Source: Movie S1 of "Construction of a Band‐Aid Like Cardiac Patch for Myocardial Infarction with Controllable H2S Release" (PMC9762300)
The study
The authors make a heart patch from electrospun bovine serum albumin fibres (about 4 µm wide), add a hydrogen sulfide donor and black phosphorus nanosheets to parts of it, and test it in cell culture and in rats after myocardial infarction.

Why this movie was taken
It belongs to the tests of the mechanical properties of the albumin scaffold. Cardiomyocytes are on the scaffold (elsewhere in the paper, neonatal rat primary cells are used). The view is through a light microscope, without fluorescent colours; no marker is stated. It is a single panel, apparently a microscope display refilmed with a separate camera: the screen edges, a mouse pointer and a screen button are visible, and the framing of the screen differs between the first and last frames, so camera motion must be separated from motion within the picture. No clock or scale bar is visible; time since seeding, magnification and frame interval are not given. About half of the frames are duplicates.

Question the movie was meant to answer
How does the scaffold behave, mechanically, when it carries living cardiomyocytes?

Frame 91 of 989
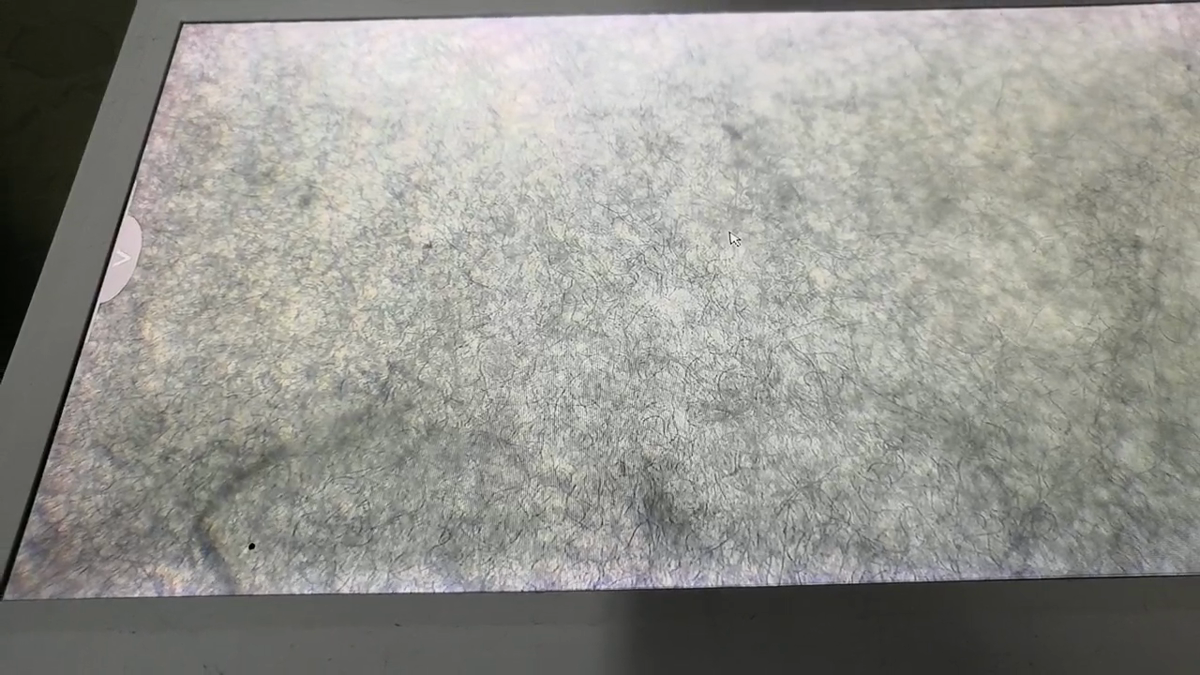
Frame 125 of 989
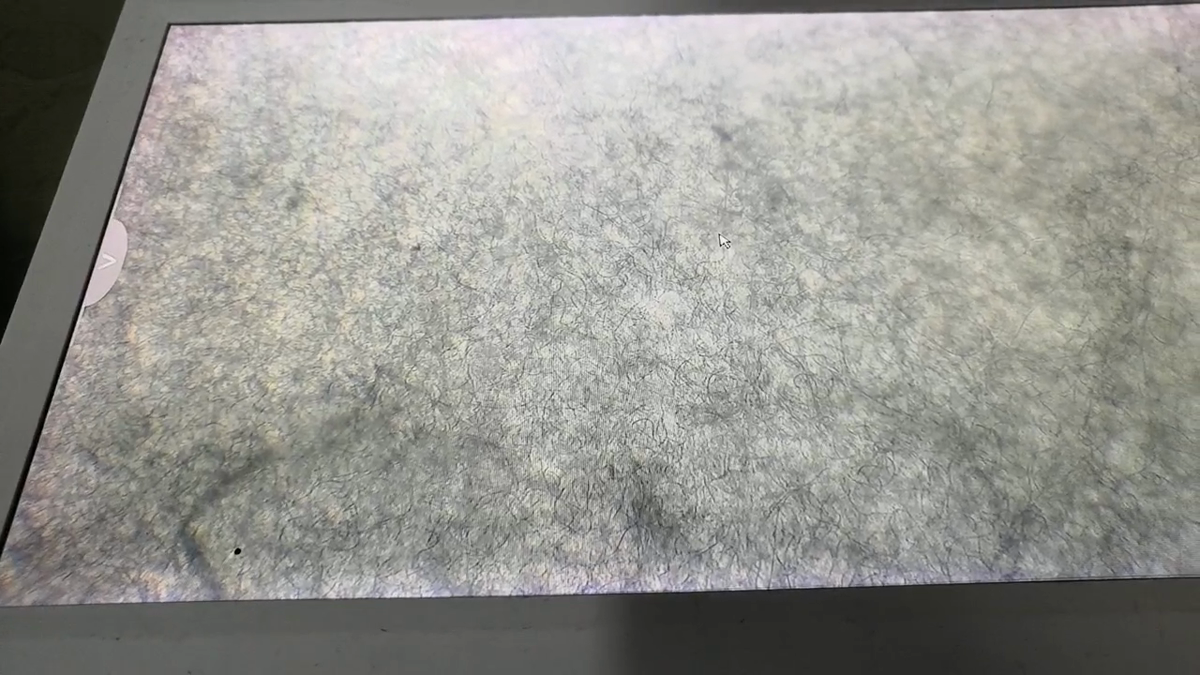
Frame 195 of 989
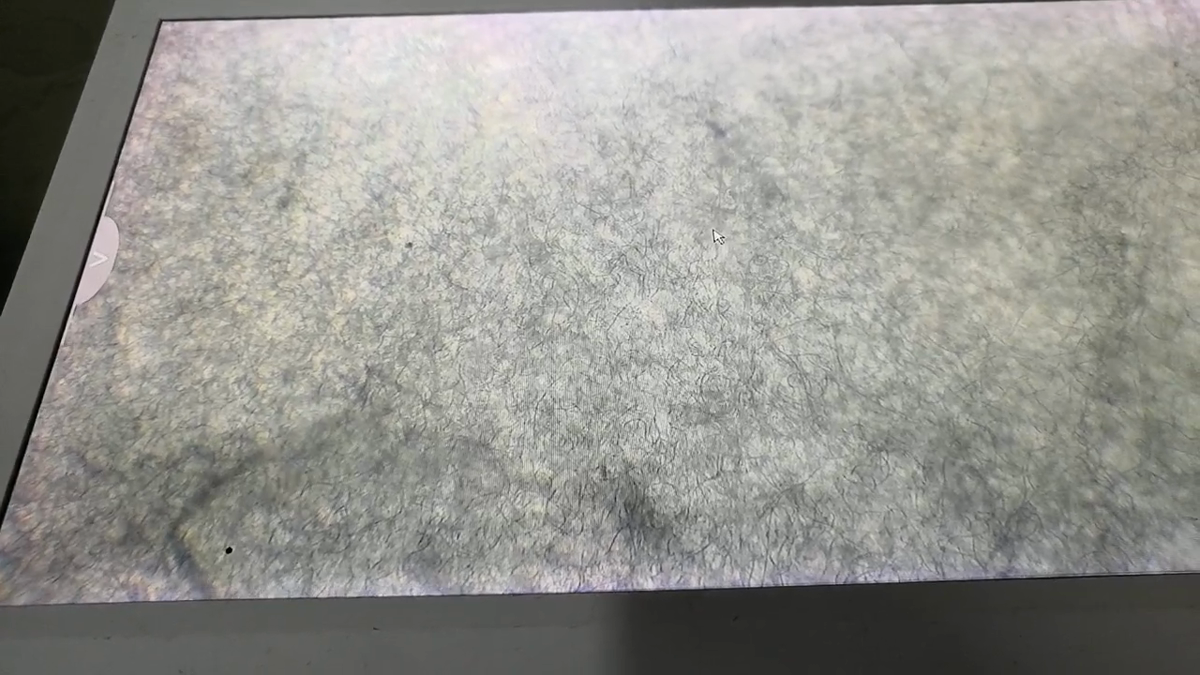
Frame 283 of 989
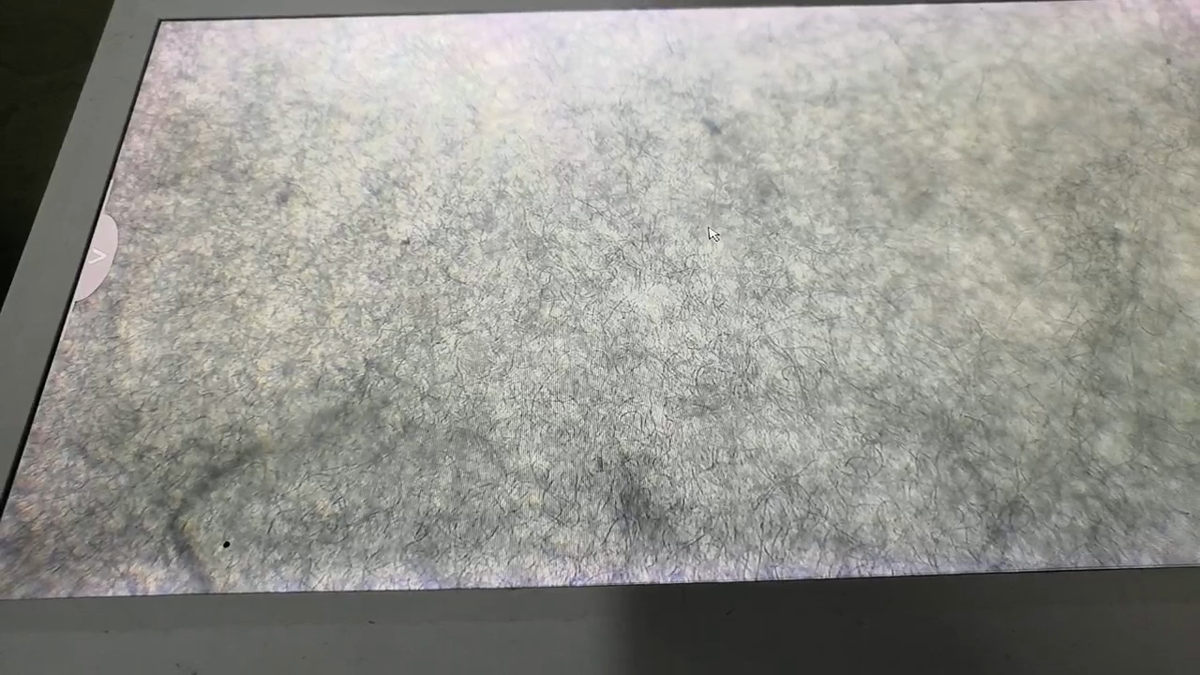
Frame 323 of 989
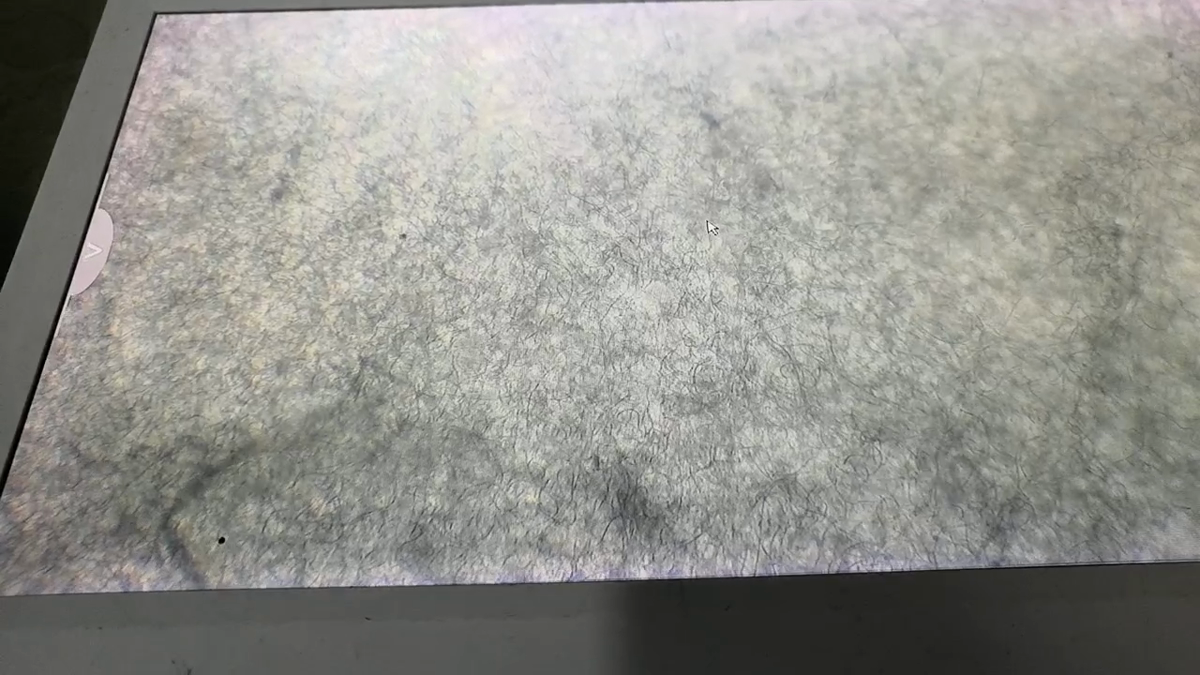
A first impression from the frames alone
The synchrony may be carried mechanically by the mat, so it does not by itself show electrical coupling in view. Seen: widely separated regions move together, in one direction, with little internal strain; the stroke falls across the mat away from the fold, with slight rotation. No individual cell or local shortening is resolved. Known: a connected fibre sheet pulled at one place moves as a whole without any gap-junction conduction across it. Inference: one strong beating cluster or margin outside the view could move the entire field, and cells in view could be quiet, sparse or beating passively with it. This weakens the notes' reading of simultaneity as coupling and excitation spread. The movie then tests the mat's connectedness and compliance more than how many cells on it contract.

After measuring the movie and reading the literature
Beating heart-patch mat moves as one sheet
In all 13 complete beats of one movie the visible fibre mat slid almost as one stiff sheet, so its shared motion alone cannot show whether the cells in view are electrically coupled or even contracting.

Heart cells on a fibre sheet can look synchronous because they fire together, or because the sheet carries them together. The tests that would decide, calcium imaging and cutting the mat, cannot be run on this movie. What can be tested is whether the motion is near-rigid.

The refilmed screen was stabilised on its own fixed marks and rectified. Thirteen complete, irregular twitches remained. In their average, translation explains 97% of displacement and rigid motion 98.5%. One mode holds on average 97% per twitch in the 12 twitches tested. The stroke keeps one axis, within about 9 degrees, in 13 of 13. In the sharp half there is no left-right onset slope (-0.033 +/- 0.037 frame per 800 px).

Several measurements go against a simple rigid reading. The stroke is largest at the upper left, not at the fold. Small strain remains and repeats between odd and even twitches, with shortening at the fold crease and stronger spots in blurred or marginal areas. Relaxation is later towards the right even in the sharp half (0.20 +/- 0.09 frame per 800 px). The vertical onset gradient fits the refilming camera's rolling shutter, but the relaxation gradient is smaller and the shutter estimate varies, so a vertical wave is not excluded. Injected contraction centres show that broad 1% centres would be found and single cells missed.

The narrow point therefore stands: shared displacement here does not by itself show electrical coupling. The wider suggestion, that one cluster outside the view drives quiet or sparse cells, is not established. The view shortens slightly along the stroke, whereas a sheet pulled from ahead and held behind should lengthen; and 0.14% shortening over about two screen widths would sum to the observed stroke (inference). Weak contraction everywhere is equally compatible. Seeding was dense.

The idea is ordinary. The authors' caption already says the scaffold shakes under the pull of beating cardiomyocytes, and the passages read argue signal transmission from conductivity and connexin 43, not from this movie. The nearest paper opened, on spidroin meshes, measured excitation with a calcium dye separately from visible beating. Mechanical linkage without electrical contact is known in spheroids. What is new is a near-rigid field measured in one movie of this mat. Movie S2 is a poor control: 5 of 870 patches show faint periodic motion and its substrate is not stated. Scale and frame rate are unknown, so no speed is claimed.

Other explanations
1. Weak contraction across the whole patch, coupled or not, summing toward a distant fixed point. FOR: shortening along the stroke, repeatable strain map, dense seeding. AGAINST: no isolated inward centre seen in the sharp area. About 0.45; compatible with the main caveat.

2. Local contraction centres in view. FOR: repeatable negative-divergence spots (r 0.87), including the fold crease at -0.55%. AGAINST: the strongest are in defocused or marginal areas; 7 of 8 compressing sites tested are uniaxial within about 15 deg of the stroke axis; residuals are larger along the stroke than across it (0.36 vs 0.21 px), as overlaid layers or a closing crease would give. LIMIT: an injected 1% centre of sigma 80 px is recovered as -0.55%, of sigma 40 px as -0.16%; single cells would be missed. About 0.2.

3. Two force components or viscous lag. FOR: looped path of the same sign in 11 of 12 twitches, second mode 1.7-1.9%, uneven relaxation. AGAINST a second driver site: one stroke axis in 13 of 13. Viscous recoil and sequential activation are not separable.

4. Conduction wave across the view. FOR: blurred right side lags (0.49 +/- 0.15 frame per 800 px), and rolling shutter does not match rise and fall equally. AGAINST: no left-right onset slope in the sharp half. A vertical wave cannot be excluded because it is confounded with rolling shutter. About 0.15.

5. Camera or screen artefact. AGAINST: pointer, dot, button and one speck do not twitch. About 0.01.

6. Stage or dish vibration. AGAINST (inference): fixed twitch-like waveform and position-dependent stroke. About 0.03.

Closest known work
NEAREST: PMC4370870 (opened by keyword passages). Same: neonatal rat cardiomyocytes beating coherently on an electrospun fibre mesh. Differs: Fluo-4 optical mapping tests excitation separately from visible motion, the control missing here. LEFT AS NEW: only the measured near-rigid field for this albumin mat, in one movie.

PMC8313529 (opened by passages): two heart-cell spheroids without contact synchronise through a shared probe. Same: mechanical link without electrical contact. Differs: entrainment of beating, not passive carriage.

PMC6895104 (opened by passages): image correlation in beating cardiomyocyte tissue. Same: displacement, strain and synchrony maps. Differs: resolves contraction centres (strain up to about 10%); no carrying mat.

PMC10295015 (opened by passages): suspended electrospun mats with "spontaneous synchronous contraction". Same: synchrony as a readout. Differs: no passive-motion test in the passages read.

PMC13492994 and PMC6224482: abstracts only.

PMC9762300 is the source paper.

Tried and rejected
- Wave from the vertical onset gradient: not accepted; confounded with rolling shutter, which fits onset better than relaxation.
- Left-to-right onset delay: absent in the sharp half, present only in the blurred right side. The relaxation delay in the sharp half remains unexplained.
- Different stroke direction in early beats (110-114 deg): rejected; baseline contaminated by the previous beat, gone with long-rest baselines. A slightly smaller stroke in those two beats remains (n=2).
- Slow recoil between beats: consecutive rest periods differ by -0.57 px in y, so rest is not a fixed state; not pursued.
- Strain spots as contraction centres: not accepted, not excluded.
- First tracking run gave no output; redone in checks.
- Movie S2 as control: only weak periodic spots.

